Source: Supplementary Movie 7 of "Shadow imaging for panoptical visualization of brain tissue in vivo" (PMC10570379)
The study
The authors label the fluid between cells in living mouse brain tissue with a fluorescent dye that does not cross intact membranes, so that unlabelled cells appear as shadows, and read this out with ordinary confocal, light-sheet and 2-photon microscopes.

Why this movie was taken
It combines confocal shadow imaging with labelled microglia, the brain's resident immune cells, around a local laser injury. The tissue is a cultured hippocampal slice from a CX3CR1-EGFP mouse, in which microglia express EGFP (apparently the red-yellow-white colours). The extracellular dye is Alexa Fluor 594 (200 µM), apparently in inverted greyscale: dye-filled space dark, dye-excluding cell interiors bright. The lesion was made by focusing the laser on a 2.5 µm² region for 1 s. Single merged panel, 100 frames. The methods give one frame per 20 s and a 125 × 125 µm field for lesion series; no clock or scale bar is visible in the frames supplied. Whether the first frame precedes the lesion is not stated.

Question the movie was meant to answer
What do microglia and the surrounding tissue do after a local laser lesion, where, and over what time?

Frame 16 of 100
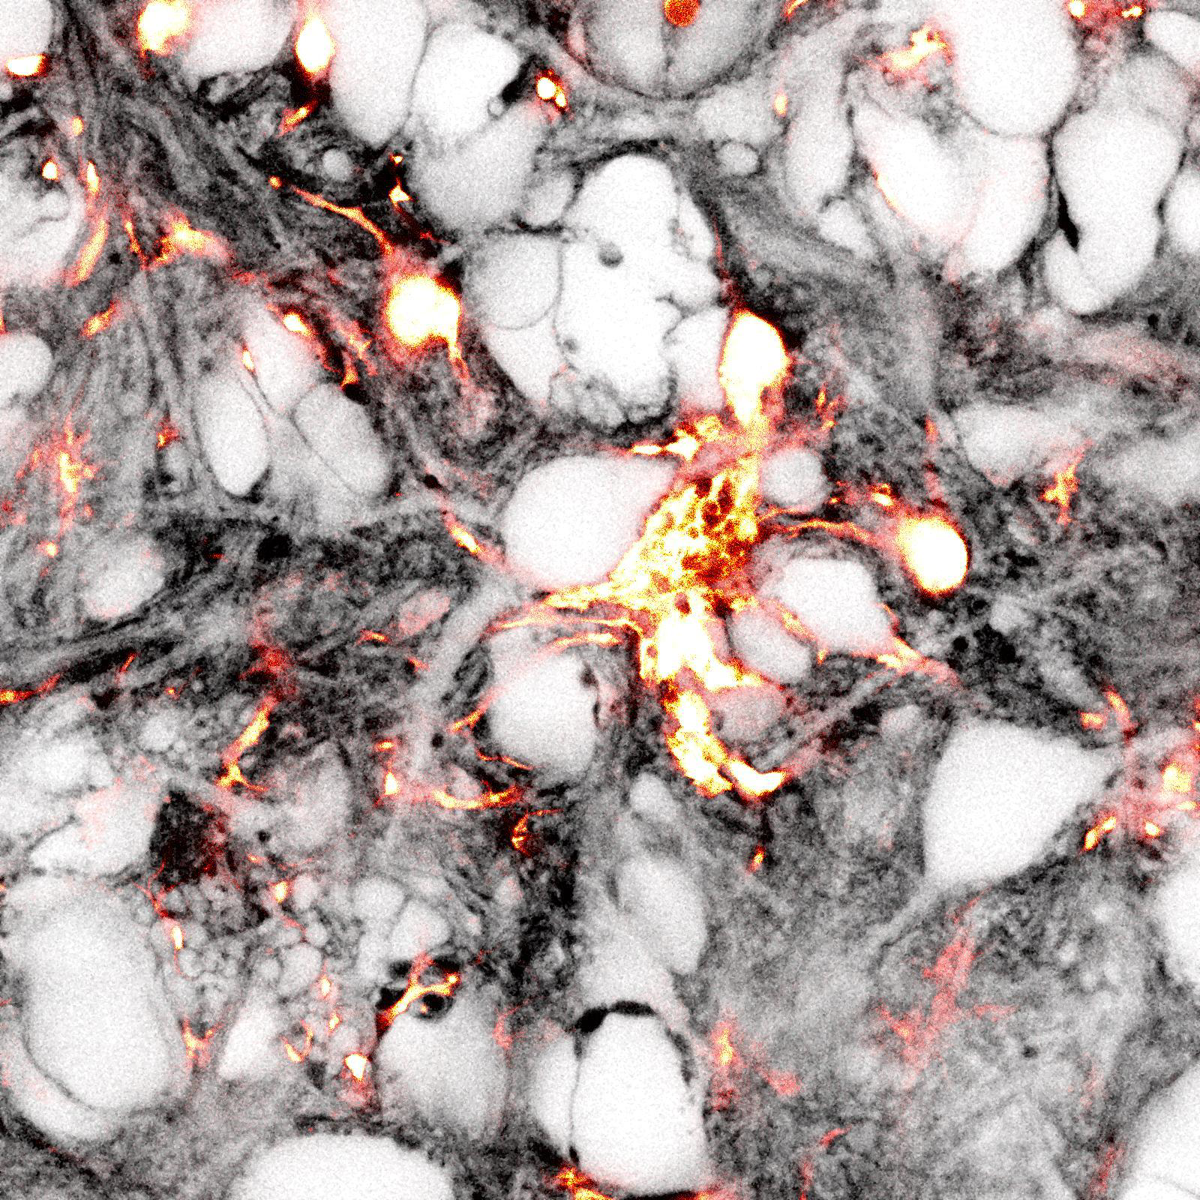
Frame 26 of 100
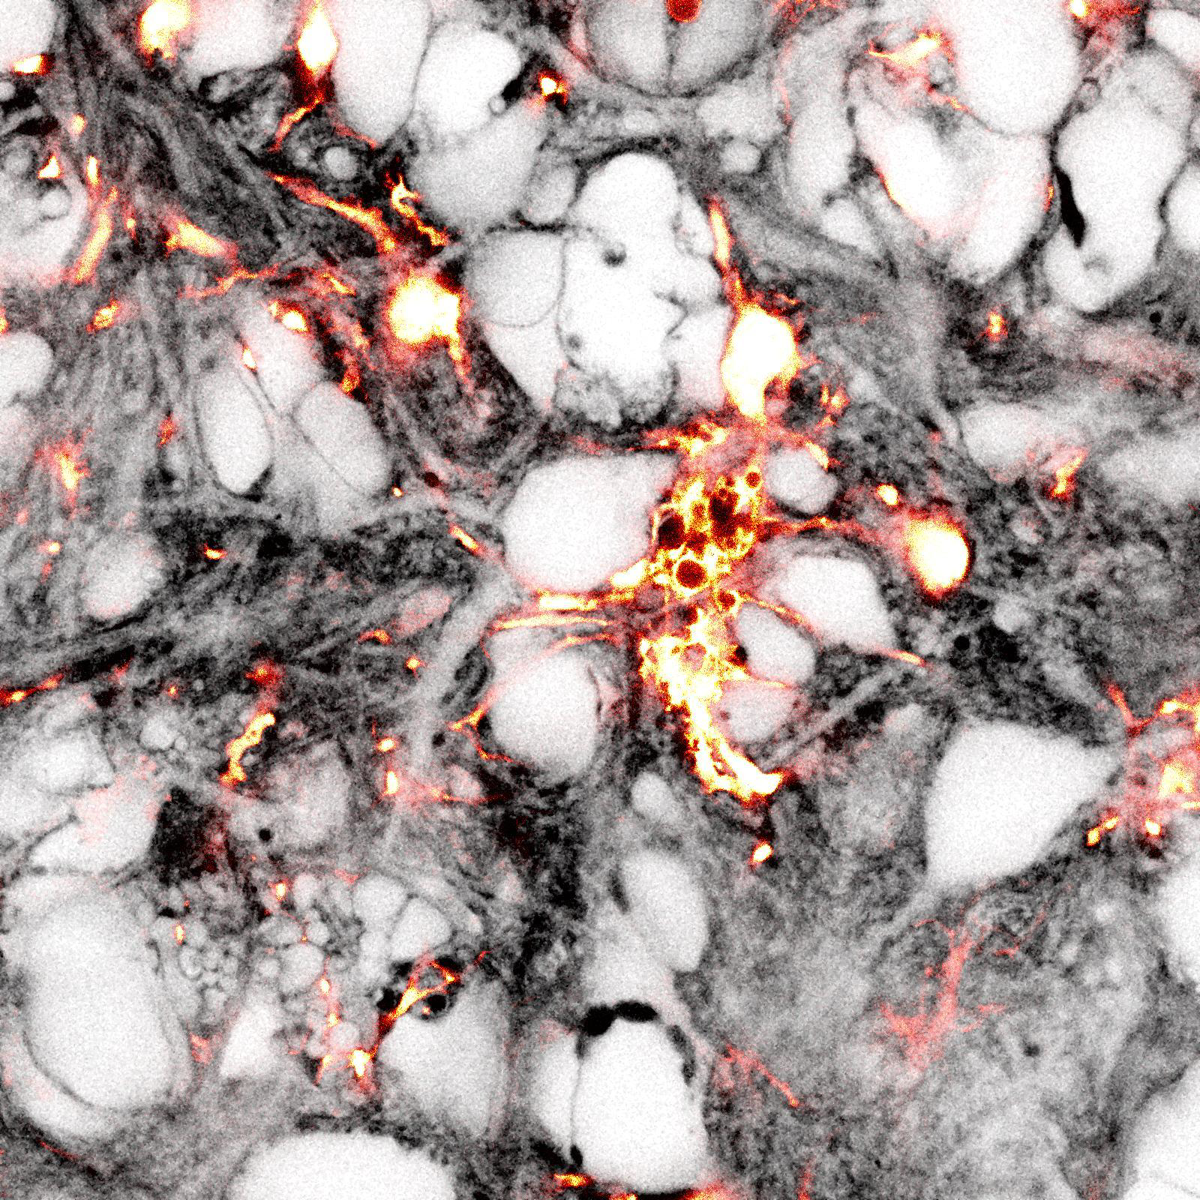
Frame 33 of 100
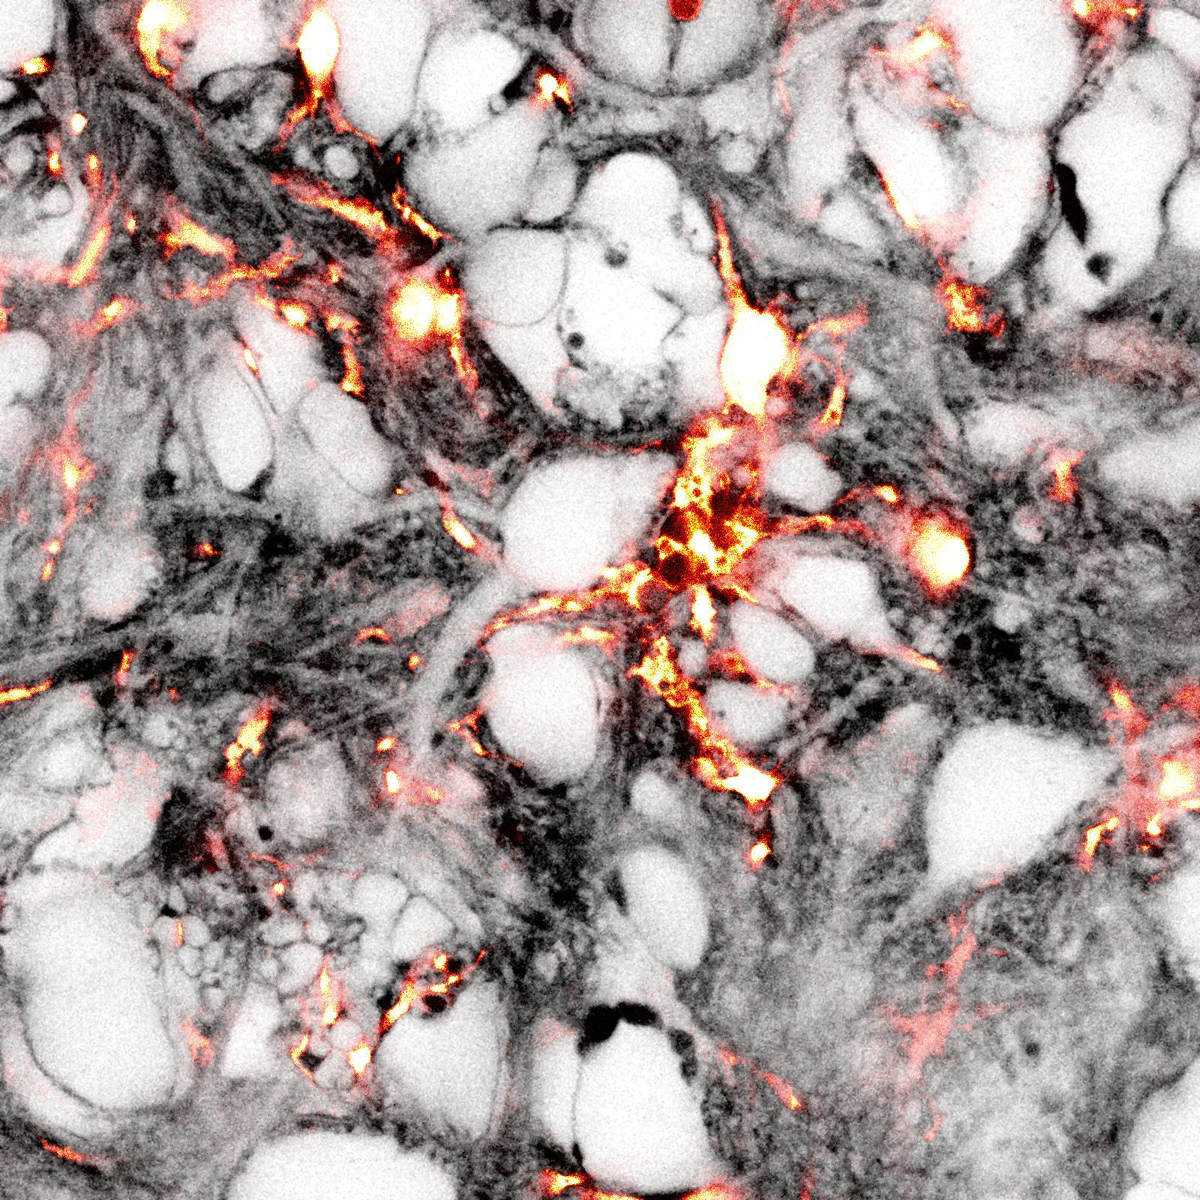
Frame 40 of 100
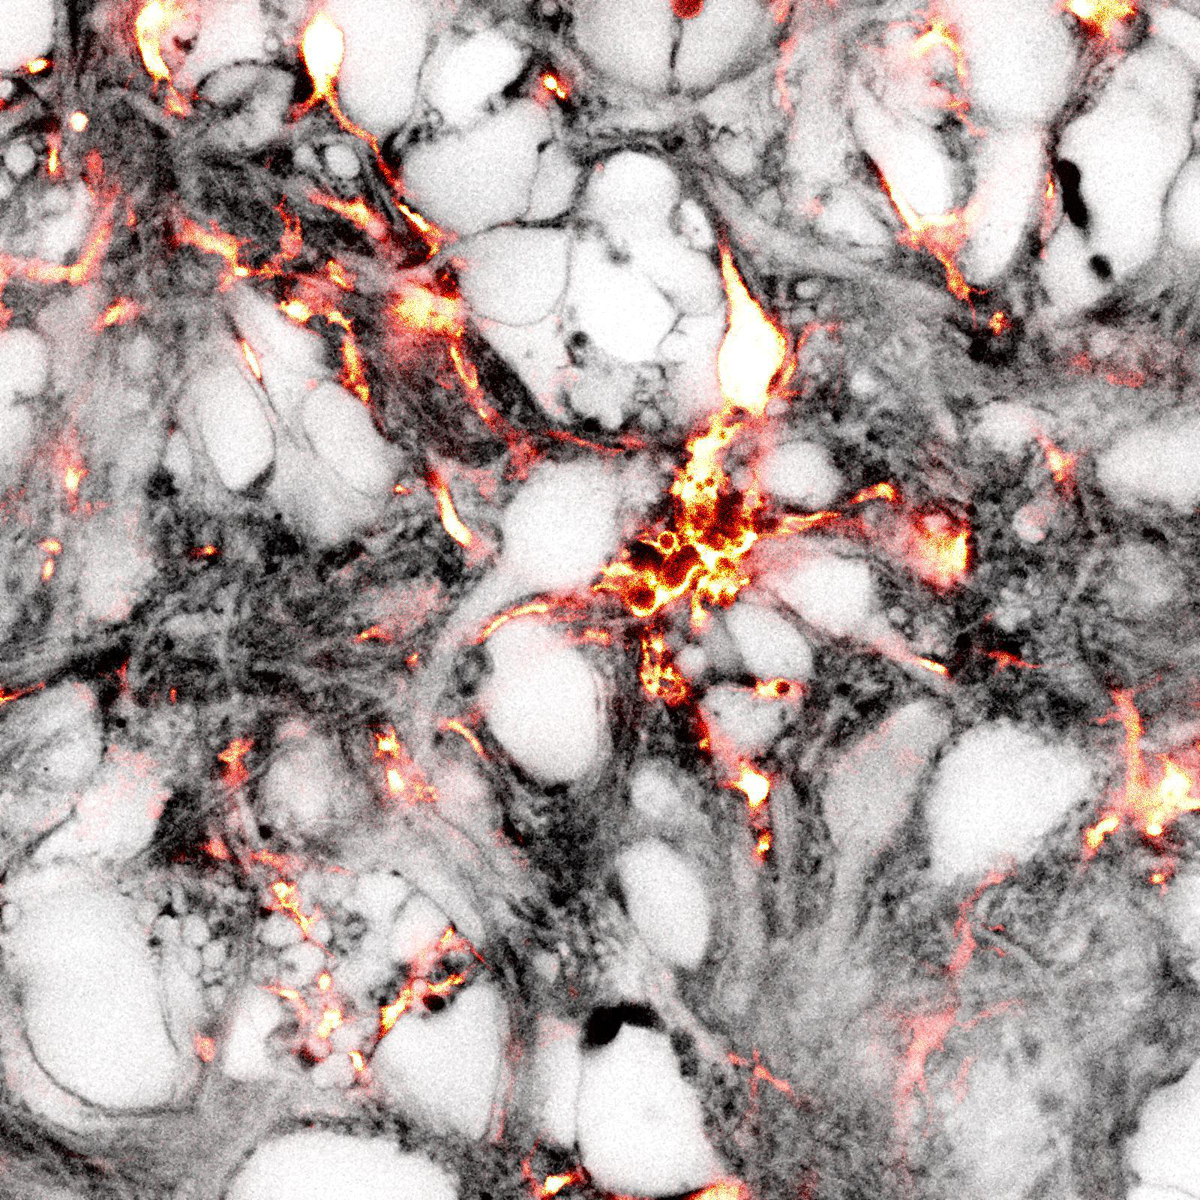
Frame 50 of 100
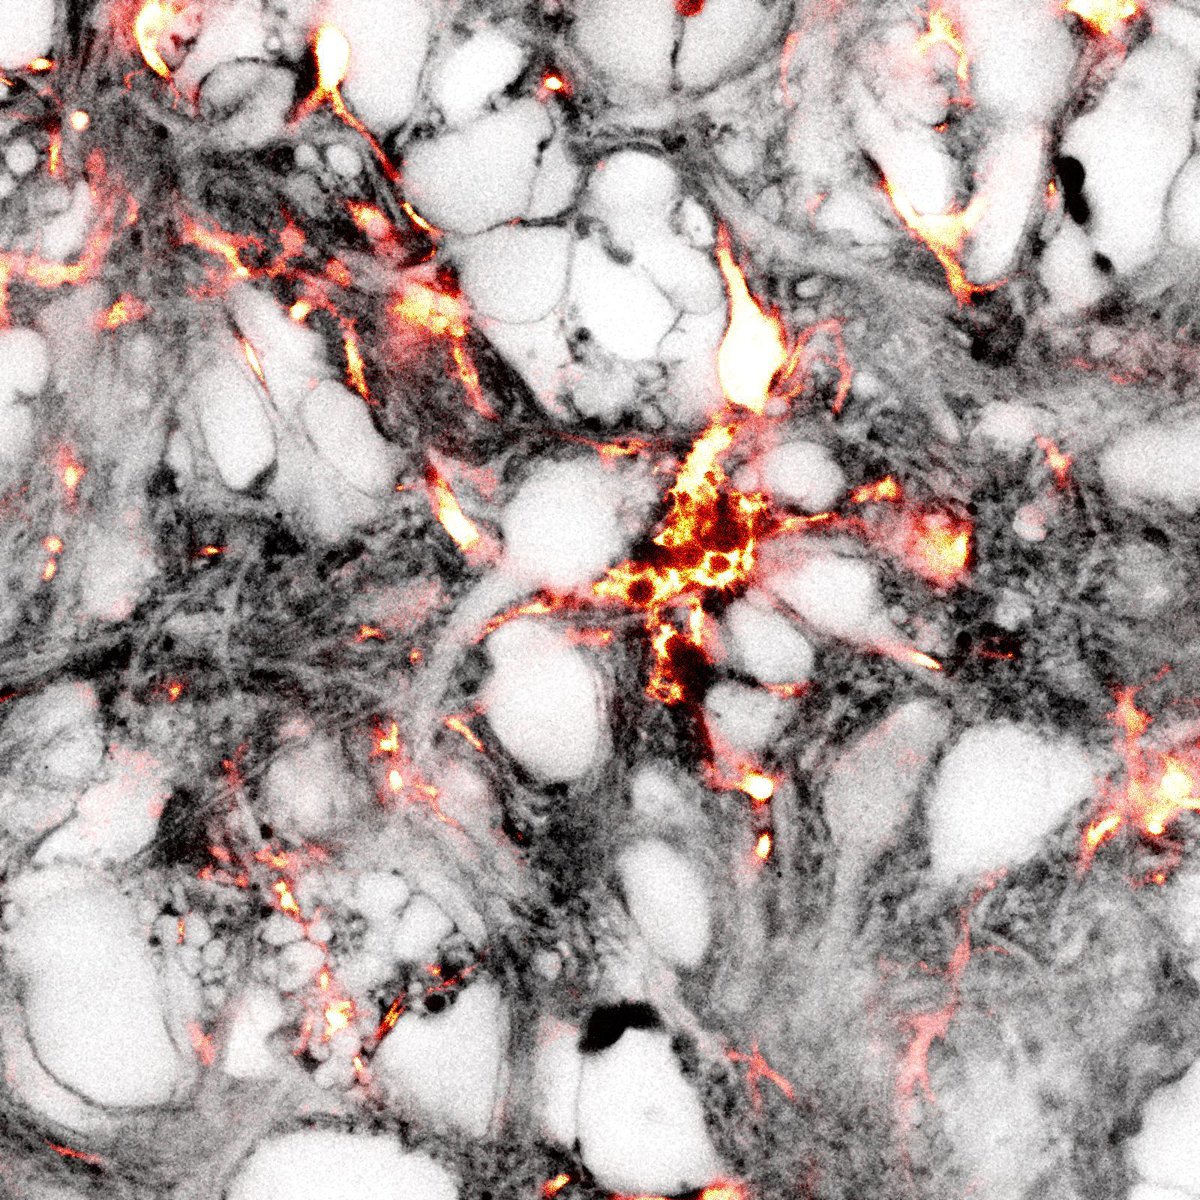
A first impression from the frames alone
Vacuole-like spaces appear to spread outward through the microglial arms from the lesion. Seen: the cover is nearly solid at frame 12. Only the part directly over the lesion becomes a lattice by frames 15-17, while the lower mass stays solid and very bright to frame 23 and is porous by 26. Round dye-filled spaces then show in an arm between the small cells (37-40), in the left-going arm (51-64), as new rings in the lower mass (60-64), and along the stalk (about 74-100). Known: ruffling microglia can take up fluid by macropinocytosis, and stressed cells can vacuolate. Inference: the order suggests vacuolation begins where membranes touch damaged material and then spreads, either as uptake and transport or as a spreading injury of the microglial arms themselves. The notes describe the froth but not this order. Focus steps at 14-16 and 51 could reveal some spaces late.

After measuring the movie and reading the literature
Dark bubbles in microglia gathered at a wound
In one movie of one tiny laser wound, the arms of the brain's immune cells fill with round dye-filled bubbles, which the authors already describe as swallowed fluid and debris; a steady outward spread of these bubbles does not hold up when measured.

This is one lesion in one plane; no other lesion movie was supplied, and no z-stack or drug test is possible.

Within minutes of the laser hit, microglial arms cover the wound and become riddled with round dye-dark holes. That is real: within 12 µm of the lesion the detector finds 2 in frames 1-8, when little microglial area is there, and 102 in frames 13-30 (2.1 per 100 µm2), while microglia 20-60 µm away stay at an unlesioned slice's level (0.25-0.40 against 0.38). Most of the first reader's sights check out: lattice by 15-17, lower mass breaking up around 26, a ring between small cells near 37-40, later rings in the left arm and lower mass.

The outward order does not hold. The stalk, put last at 74-100, has two small holes at frame 34 and one near its top at 37-40. The outer left-arm hole becomes clear at frame 51, exactly where the image jumps, and is lost by 66. Across 15 threshold settings, onset against distance is positive in 5 and negative in 10; another strict run gave +0.83 from ten tracks. Density at 12-20 µm does rise, but detections per frame only go from 1.6 to 1.9; the microglial area there roughly halves. Since the detector misses many rings, a weak trend cannot be excluded.

The one ring traced through its formation suggests something more ordinary. At frames 24-32 a grey, dye-excluding body sits beside the left arm; at 33 EGFP wraps it; at 34 a closed ring surrounds a dark centre. This 'vacuole' replaced tissue already there. A pale body is enclosed nearby at 62-64. Dark tissue expands in the lower region after frame 26, though not monotonically before. Local engulfment, with some process thinning, is the likeliest reading, but it is inferred. Stalk holes had no visible bleb beside them and may be swallowed fluid or transported phagosomes (3 of 10 long tracks moved outward, none inward).

The paper already treats these holes: it segments them as phagocytic cups, 130 over eight lesions, 63.1% lysed, shows rings at 10 and 20 minutes, and tells a reviewer that the hollows reflect uptake of interstitial dye. Similar cups were filmed after laser ablation in zebrafish.

What is left is a single lead: a bleb that turned dye-filled as it was wrapped. If common, some 'lysed' cups would be products of engulfment. One event cannot show that.

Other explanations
1. Macropinocytosis of dye-filled fluid (could coexist, about 35%; sole cause about 10%). For: small round dark holes in the stalk with no visible bleb beside them; the authors say the hollows reflect uptake of fluorescent interstitial solution. Against: the one traced ring formed around a solid bleb. 
2. Vacuolation or injury spreading along arms (about 10%). For: strict-threshold ranks (+0.83, n=10), density rise at 12-20 µm, and late dimming of the cover with dark area about 50 µm2 by frame 91. Against: early stalk holes, sign change across thresholds, near-flat detections per frame at 12-20 µm. 
3. Transport of phagosomes from lesion to soma (about 15% for some holes). For: stalk holes lie on the path to the upper soma; 3 of 10 long tracks moved outward >1 µm, 0 inward. Against: median drift 0.5 µm; no hole was followed lesion-to-soma. 
4. Thinning or focus change revealing gaps between interwoven processes (about 40% for much of the early lattice). For: EGFP area falls with time; image jumps at 14-19 and 50-51. Against: isolated closed rings persist across frames with no jump.

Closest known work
Nearest: PMC10570379 (opened, source): same kind of holes and the same uptake reading; no distance order given. What would be left as new is the order, which is not supported here, and one bleb-to-ring event. PMC4553390 (opened in passages): laser-ablated zebrafish neurons; microglia form bulbous phagocytic cups and a 10 µm phagosome-like structure, debris uptake in 20-30 min; differs in species and has no extracellular dye. PMC10902105 (opened in passages): later shadow-imaging review; cites the microglia data, passages found say nothing of vacuoles. PMC9304177 (opened in passages): laser-evoked process chemotaxis in slices; passages found do not describe vacuoles. PMC9674339 and PMC13476746 (abstract openings only, not opened): efferocytosis and branches in zebrafish; microglial migration to cortical laser lesions. Davalos 2005, Nimmerjahn 2005 and Hines 2009 are recalled leads, not opened.

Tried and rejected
Onset versus distance for tracked holes over 15 threshold settings (no stable sign) and a separate two-threshold run. EGFP-normalised density looked outward at 12-20 µm, but detections per frame showed the shrinking EGFP area drives most of it. Region-wise onset by detector was dropped because recall was poor (none found in the between-cell arm although a ring is visible at 37-40). Remote microglia and SI Movie 5 served as controls; SI Movie 5 scale was assumed equal. Nine literature searches. Not done: tracing other rings back for bleb precursors; a blinded hand score of every ring's onset.

